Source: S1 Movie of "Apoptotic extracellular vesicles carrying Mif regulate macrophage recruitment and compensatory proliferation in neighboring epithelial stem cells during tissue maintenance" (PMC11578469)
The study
The authors use a drug-activated enzyme to kill some of the basal epithelial stem cells in the two-layered epidermis of living zebrafish larvae, and study how the dying cells affect neighbouring stem cells and macrophages.

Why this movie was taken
It is part of the basic description of the cell-killing system. A Gal4/UAS line makes a scattered subset of basal epithelial cells express the bacterial enzyme nitroreductase fused to mCherry (magenta). Larvae 4 days old are given metronidazole (standard treatment 10 mM for 4 h), which the enzyme turns into a toxic, DNA-damaging product inside the labelled cells only. Unlabelled neighbours are present but not visible. Single panel; each frame is a maximum intensity projection of a confocal z-stack, one every 5 min. The printed clock (hh:mm:ss) runs from 00:00:00 to 01:35:00; how its zero relates to drug addition is not stated. Scale bar 10 µm.

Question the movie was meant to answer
What happens to the shape and integrity of the labelled cells over time after metronidazole treatment?

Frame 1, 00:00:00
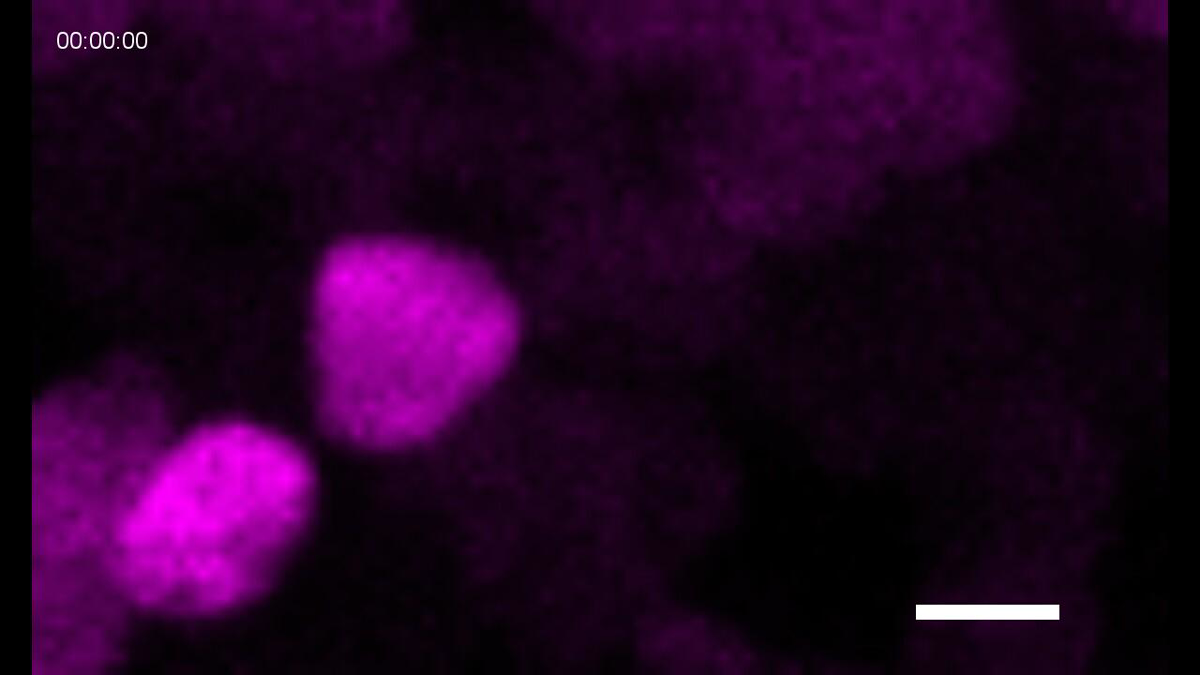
The larval zebrafish epidermis is a two-layered barrier: an outer periderm covers basal stem cells that sit on the basement membrane and normally renew the tissue. A scattered subset of these basal cells makes nitroreductase-mCherry. In those cells the enzyme reduces metronidazole to a product that damages DNA, so each cell generates its own poison while unlabelled neighbours should be spared. The fusion protein also reports on integrity: mCherry should stay inside as long as the membrane holds, and would break into separate pieces if the cell fragmented.

At clock zero two strongly expressing cells are still whole. Each has a continuous, smooth border and mCherry spread through its interior, with no blebs or detached fragments. Expression is mosaic, since dimmer labelled cells lie beside and beyond them; enzyme dose, and so probably the rate of poisoning, should differ from cell to cell. One of the bright pair is about 13-14 µm across and the other about 14 by 10 µm, both with mostly rounded outlines. Labelled cells in DMSO-treated larvae of a companion movie can be just as compact, so this shape alone is no sign that death has begun; without a pre-drug frame, an early loosening from neighbours can be neither shown nor excluded.

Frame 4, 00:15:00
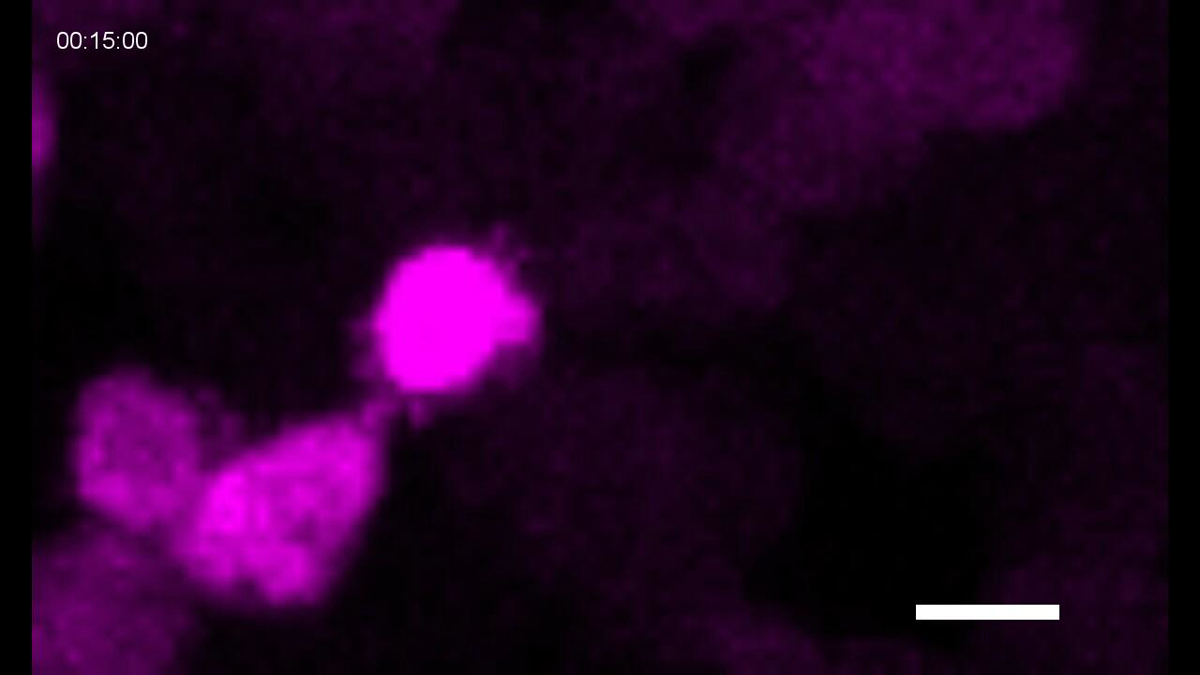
The first of the two bright cells has entered the contraction phase of death, abruptly: it is still broad and smooth at 5 min, shrunken with a ragged rim by 10 min, and a compact ball about 10 µm across by 15 min, having lost about a third of its projected area. Its mCherry becomes intense enough to saturate, so the membrane probably still holds while the cytoplasm condenses, although rounding up also stacks more signal into the projection. Shrinkage without leakage fits apoptosis better than necrotic swelling and rupture. The fine projections around it are probably retraction fibres, membrane still anchored where the cell pulled away, or small early blebs.

Its bright neighbour remains whole but draws out a tapered corner toward it, perhaps tugged through a surviving contact or spreading into vacated space. A dimmer cell on that neighbour's far side contracts between 10 and 15 min, ahead of the brighter neighbour, so death is asynchronous and initial mCherry level alone does not set its order.

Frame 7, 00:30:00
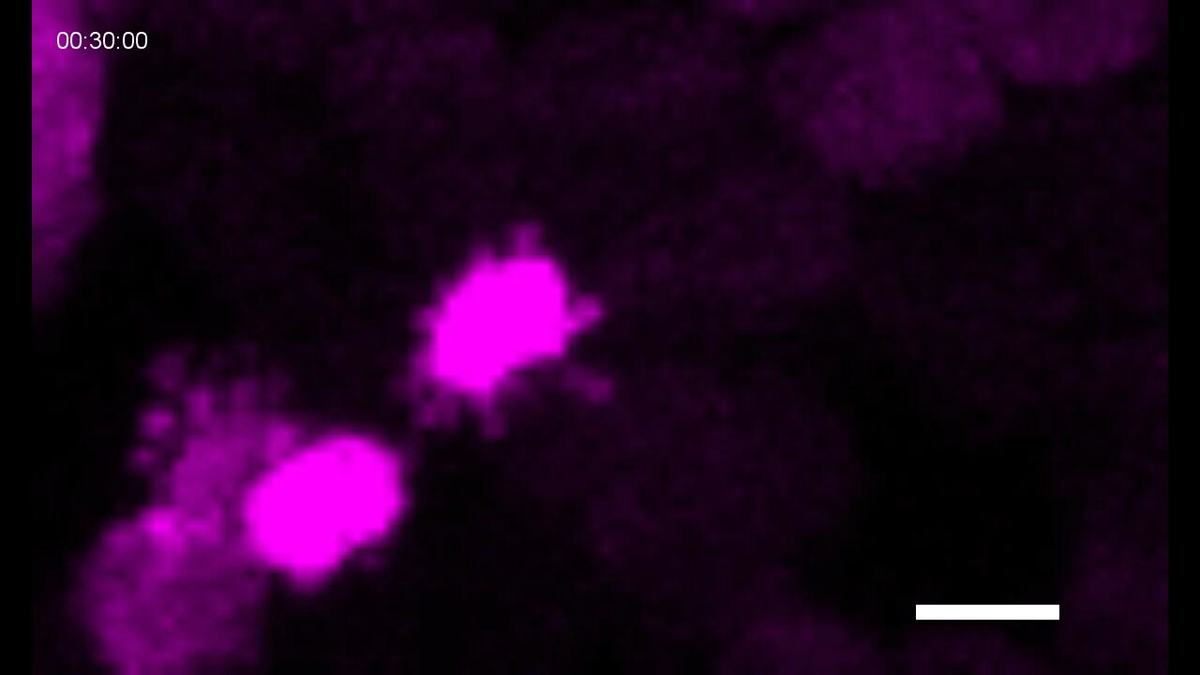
The second bright cell has now condensed too, while the dim cell beside it is breaking apart. At 20 min the bright cell still ends in a thin strand reaching toward its already rounded neighbour. It brightens and shortens by 25 min, and by 30 min the strand is gone and the cell is a compact body about 11 µm long. This favours a surviving adhesion that stretched and then let go over active spreading into vacated space.

The first cell stays condensed and strongly fluorescent, but knobs multiply around it, so blebbing now looks likelier than retraction fibres alone. Actomyosin contraction pushing membrane off a weakened cortex is the usual cause. Its core has not dispersed, arguing against gross rupture.

The dim cell turns ragged, then sheds mCherry-filled specks of about 1–2 µm, consistent with membrane-bound apoptotic bodies. It fragments before the brighter cell that contracted earlier, so the pace of dismantling also differs between cells. The labelled cell bordering it remains largely whole.

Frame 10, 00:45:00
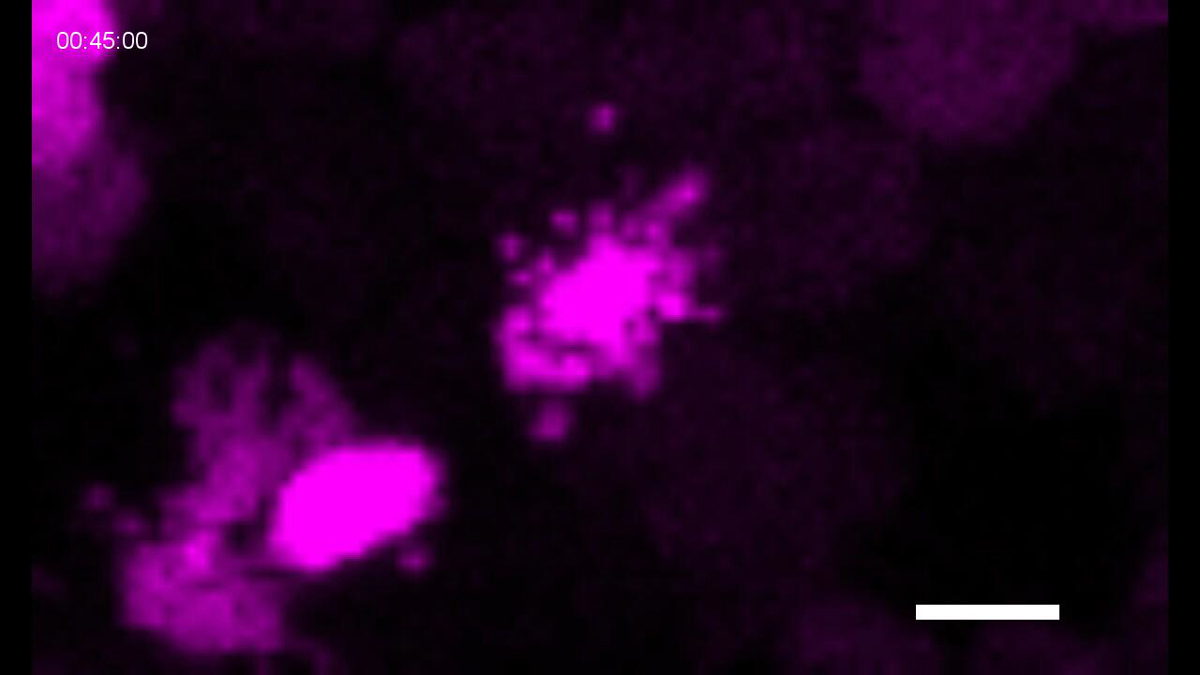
The first cell has moved from blebbing into early fragmentation. By 35 min it carries longer, stalk-like protrusions; by 40 min many end in beads and some have separated. By 45 min a shrunken core is ringed by mCherry-filled pieces, mostly 1–2 µm and many still touching it, with one lying about 12 µm away. Thus roughly half an hour separates condensation from the start of breakup. Beads that stay bright point to membrane-sealed apoptotic bodies rather than lysis. In earlier work on this tissue, dying basal cells also extended thin projections tipped with apoptotic bodies, whose retraction seemed to detach them (PMC6400930); tethers pulled as the core contracts would look the same.

The second bright cell, condensed later, remains largely intact with only small edge blebs. The cell bordering the dim fragments contracts by 40 min and is ragged and gapped by 45 min, so it too is dying. A moderately labelled cell mostly out of view also pulls in and brightens from 40 min, peeling away from a dim neighbour that keeps its shape.

The two bright cells separate by about 5 µm. Dim cells near the first shift 4–7 µm the same way, so the surrounding epithelium is probably carrying its remains. Engulfing cells would be invisible here, so uptake of the fragments cannot be judged.

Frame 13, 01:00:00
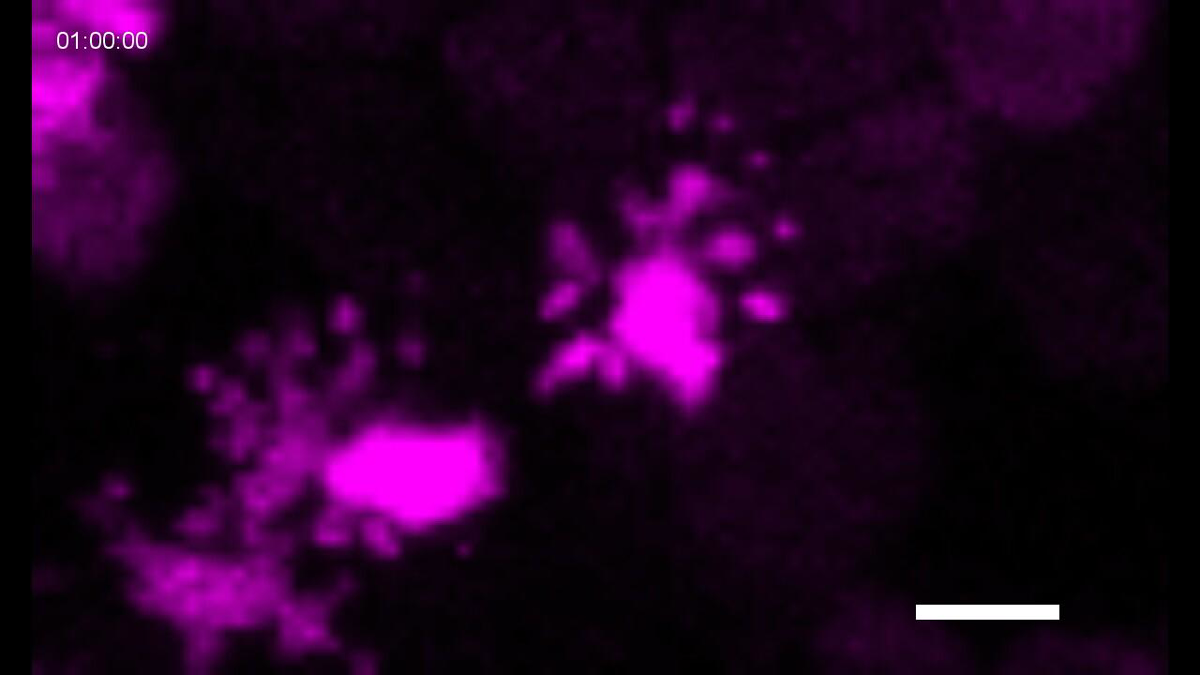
The first cell is now separating its remains: by 55 min gaps open between its core and the surrounding pieces, and by 60 min a core about 9 by 6 µm sits among discrete bodies, many 2-3 µm long. The stalks have probably pinched off and resealed into apoptotic bodies; bodies shed by dying basal cells in this tissue averaged about 2.3 µm in earlier work (PMC6400930). mCherry is retained in them, which still argues against lysis, and their outward spread could reflect neighbours pushing in or engulfing them, both invisible here.

The second bright cell remains condensed 30 min after it contracted, with only small beads along one edge, some of which may be debris from the dim cells. The earlier dim cell has broken into scattered specks, and its bordering cell grows spiky and gapped. The cell mostly out of view, contracted since 40-50 min, is split by clefts from 55 min, so in this cell breakup follows condensation within about 15 min.

Several very dim cells stay smooth and whole, as expected if low enzyme dose spares or delays death. Most shift about 5 µm alongside the dying pair, consistent with tissue or larval drift, but the one just beside the first cell's core moves only about 2 µm, so the sheet is also deforming.

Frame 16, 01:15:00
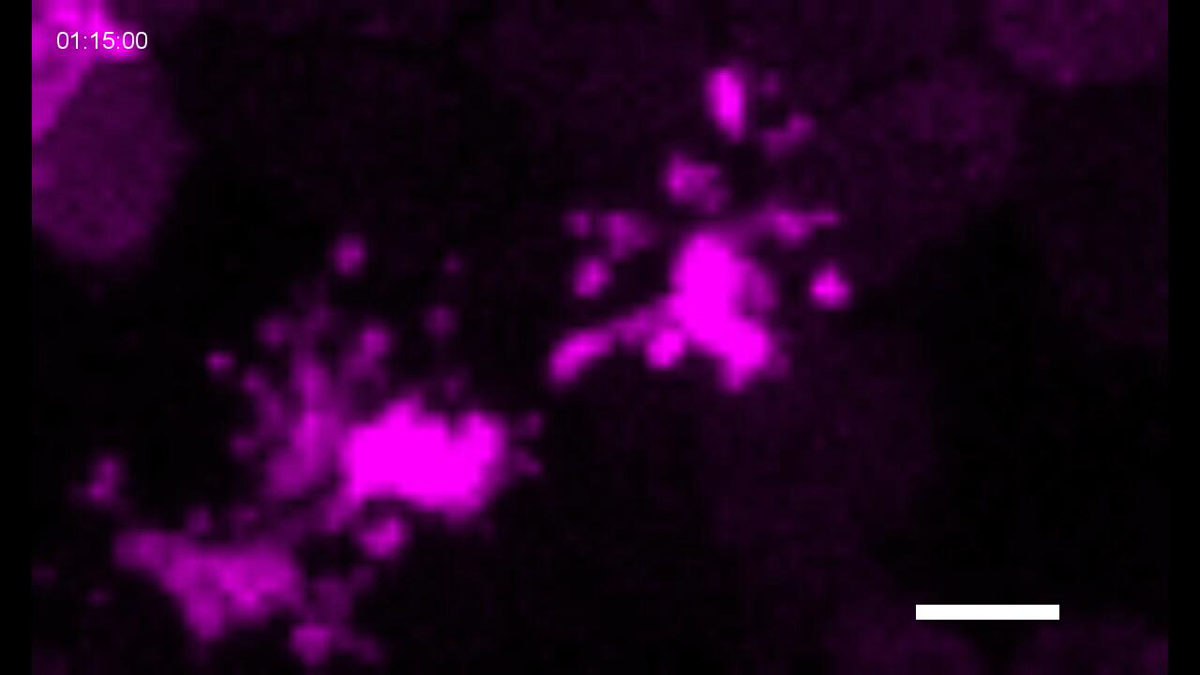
The second bright cell now begins to bleb over its surface, about 35 min after it condensed. Its smooth edge becomes knobbed by 65 min, and by 75 min it is lobed, with small beads beyond its far end, but the bulk of the cell is still one body about 11 µm long. The first cell went on to shed pieces sooner, so the early steps are shared but the tempo is not.

The first cell keeps dismantling, and the number of separate bodies around it rises from about five to eight or so. Its core narrows to about 5 µm across as material is lost, and a strand drawn out from it at 65 min has become a separate body about 4-5 µm long by 75 min. Another fragment stays within about 1 µm of its place while the core drifts nearly 4 µm with the surrounding cells. A narrow gap beside it at 65 min is bridged by 70 min, and by 75 min the link is a thinning strand. That supports stretching of an anchored tether, although a neighbour's grip would look the same. The fragments keep their mCherry, so most are probably sealed.

The dim cell's bordering neighbour also sheds larger pieces, while very dim cells remain smooth and whole, consistent with death confined to cells with enough enzyme.

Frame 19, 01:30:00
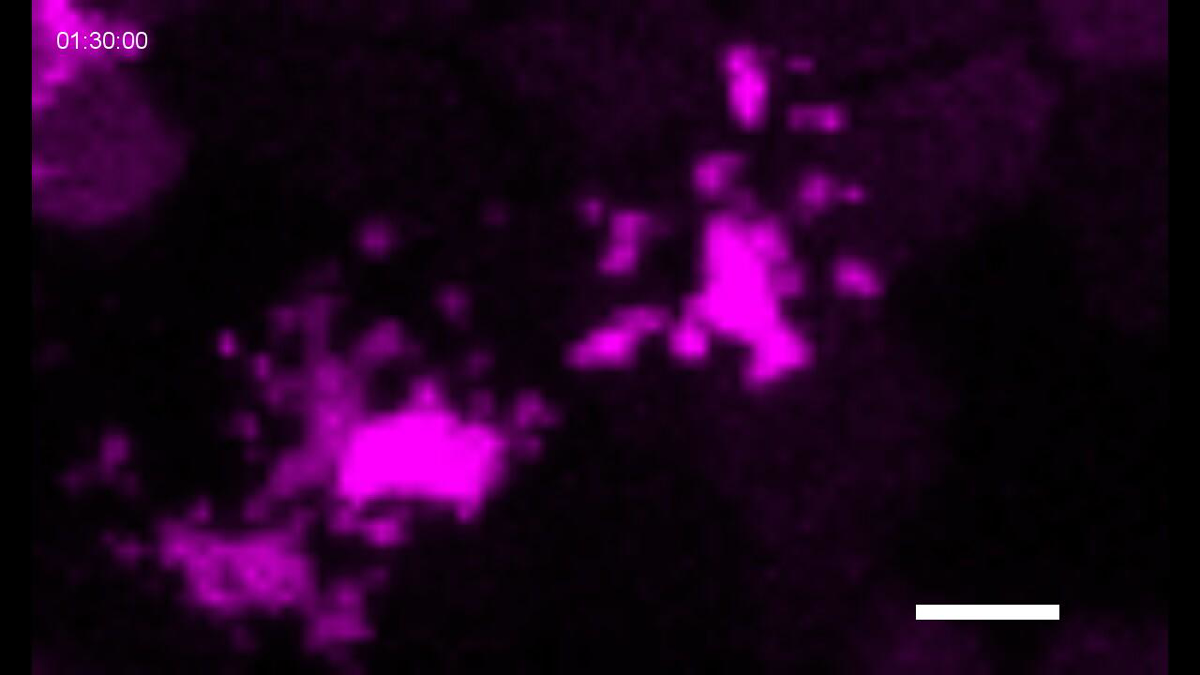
The dying cells have slowed. The number of separate bodies around the first cell holds at about seven to nine, so little new breakup occurs and the pieces already formed mostly change shape. The first cell's core stays about 5 µm wide and grows more knobbed. The strand to its side fragment narrows to a faint neck, dimmest at about 40% of the fragment's brightness at 80, 85 and 90 min. The link is probably thinning toward parting, but a gap narrower than about 1 µm could not be told from a thin tether.

The second cell remains one body about 11 µm long, with a few more beads beyond its far end. Its surface blebbing has not led on to bulk fragmentation.

The first cell's fragments travel about 2 µm with their core and with the nearby dim cells, keeping roughly the same arrangement. They are probably held between or inside surrounding cells, not floating free. They have neither faded nor dispersed, which fits sealed bodies; but mCherry tolerates acid, so brightness cannot exclude uptake into phagosomes. Very dim cells remain whole and smooth.

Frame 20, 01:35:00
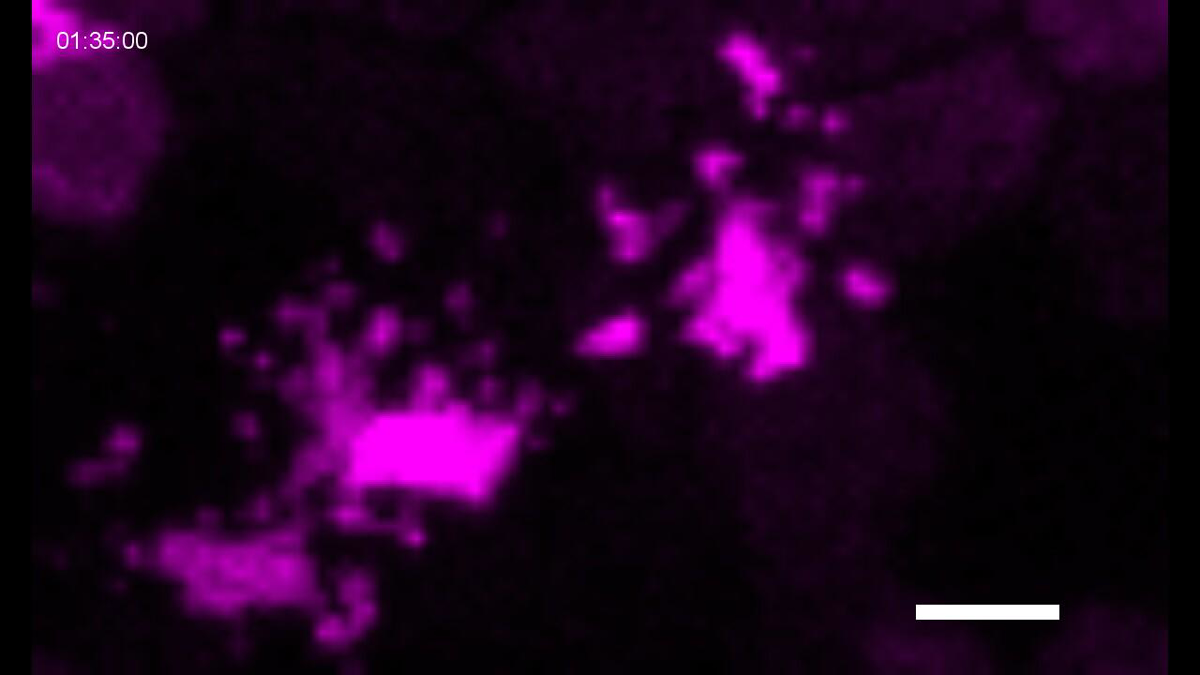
The first cell's side fragment now looks fully severed. The faint neck that joined it is gone, leaving a gap of about 3 µm at background level, while the fragment has shortened from about 6 µm to a compact body about 4 µm long. This fits a tether parting and its ends retracting and resealing, although one frame cannot exclude reconnection. The core stays knobbed, and the surrounding bodies only change shape slightly.

The second cell is still one bright body about 12 µm long, over an hour after condensing, so contraction does not commit a cell to rapid fragmentation. Very dim cells remain smooth and whole.

Across the movie, both bright cells contract within about 10 min. The first then blebs and breaks up over tens of minutes while the second stays in one piece, and labelled cells that fragment keep mCherry in discrete pieces. Every cell seen to die began clearly brighter than those still whole, so enzyme level probably decides which cells die in this window, if not their order. The shapes support apoptosis-like dismantling over lysis; in earlier work the same treatment activated caspase-3 in these cells (PMC6400930). Caspase activity, clearance and the health of unlabelled neighbours are not shown here.

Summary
Basal stem cells carrying nitroreductase-mCherry convert metronidazole into a DNA-damaging product, so each should largely poison itself. mCherry also reports whether the cytoplasm stays enclosed.

At 0 min two bright cells are whole. The first contracts abruptly between 5 and 15 min and the second by 30 min, and mCherry brightens as each cell compacts. The first cell blebs, extends beaded protrusions at 35-40 min and begins to fragment by 45 min. At 60 min discrete bodies surround a core about 9 by 6 µm; their number levels off after about 70 min, and by 95 min a tethered piece appears severed. Actomyosin contraction probably drives the rounding and blebbing.

A dimmer cell fragments by 30 min, ahead of both bright cells, its bordering neighbour becomes ragged from 45 min, and a cell mostly out of view contracts by 45-50 min and splits from 55 min. The second bright cell remains one body at 95 min, with changing surface lobes. Very dim cells stay smooth, suggesting that too little enzyme spares or delays death. Fragments retain mCherry, favouring apoptosis-like dismantling over lysis.

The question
After treatment, labelled cells lose their smooth outlines, shrink, bleb and, in several cases, break into mCherry-filled bodies. The movie answers this clearly for the first bright cell: whole at 0 min, condensed and knobbed at 30 min, fragmented at 60 min, and more dispersed at 75-95 min.

For the labelled population the answer is partial. The second bright cell condenses without bulk fragmentation, very dim cells stay whole, and few cells are in view. Timing from drug addition is unknown, and this movie has no untreated control, although most labelled cells in the DMSO-treated larva of a companion movie stay whole over 8 h. Retained mCherry suggests sealed fragments, but saturation could hide slight leakage. Caspase activity was not measured here, so apoptosis is inferred from shape; earlier work found active caspase-3 in these cells after the same treatment (PMC6400930).

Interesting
1. Condensation and fragmentation are separable. The second bright cell stays in one piece over an hour after contracting, whereas the first begins to break up in about 30 min and the cell at the edge of view in about 15. Caspase or ROCK activity, or confinement by neighbours, may differ. The difference is clear, its cause a guess. Test: caspase and myosin reporters, with ROCK inhibition.

2. The first cell's remains span about 25 µm by 95 min, beyond its original 13-14 µm, yet largely keep their arrangement and drift with nearby cells. Neighbours may be dividing up and holding the corpse. The spread is clear; engulfment is uncertain here, though a companion movie shows a tp63-positive stem cell taking up such a fragment. Test: label neighbour and macrophage membranes in this view, plus phagosome markers.

3. Brightness appears to predict which cells die but not their order. All five cells seen to die started at least about 1.4 times brighter than any seen to stay whole, yet a dim one fragmented before both bright ones. Enzyme level may set a threshold while cell state sets the pace. A dim cell beside the dying cell at the edge of view also stays smooth, so contact with a dying cell may not suffice to kill. Confidence is low, with few cells. Test: calibrate enzyme level, add cell-cycle and DNA-damage reporters, and track labelled and unlabelled neighbours longer.

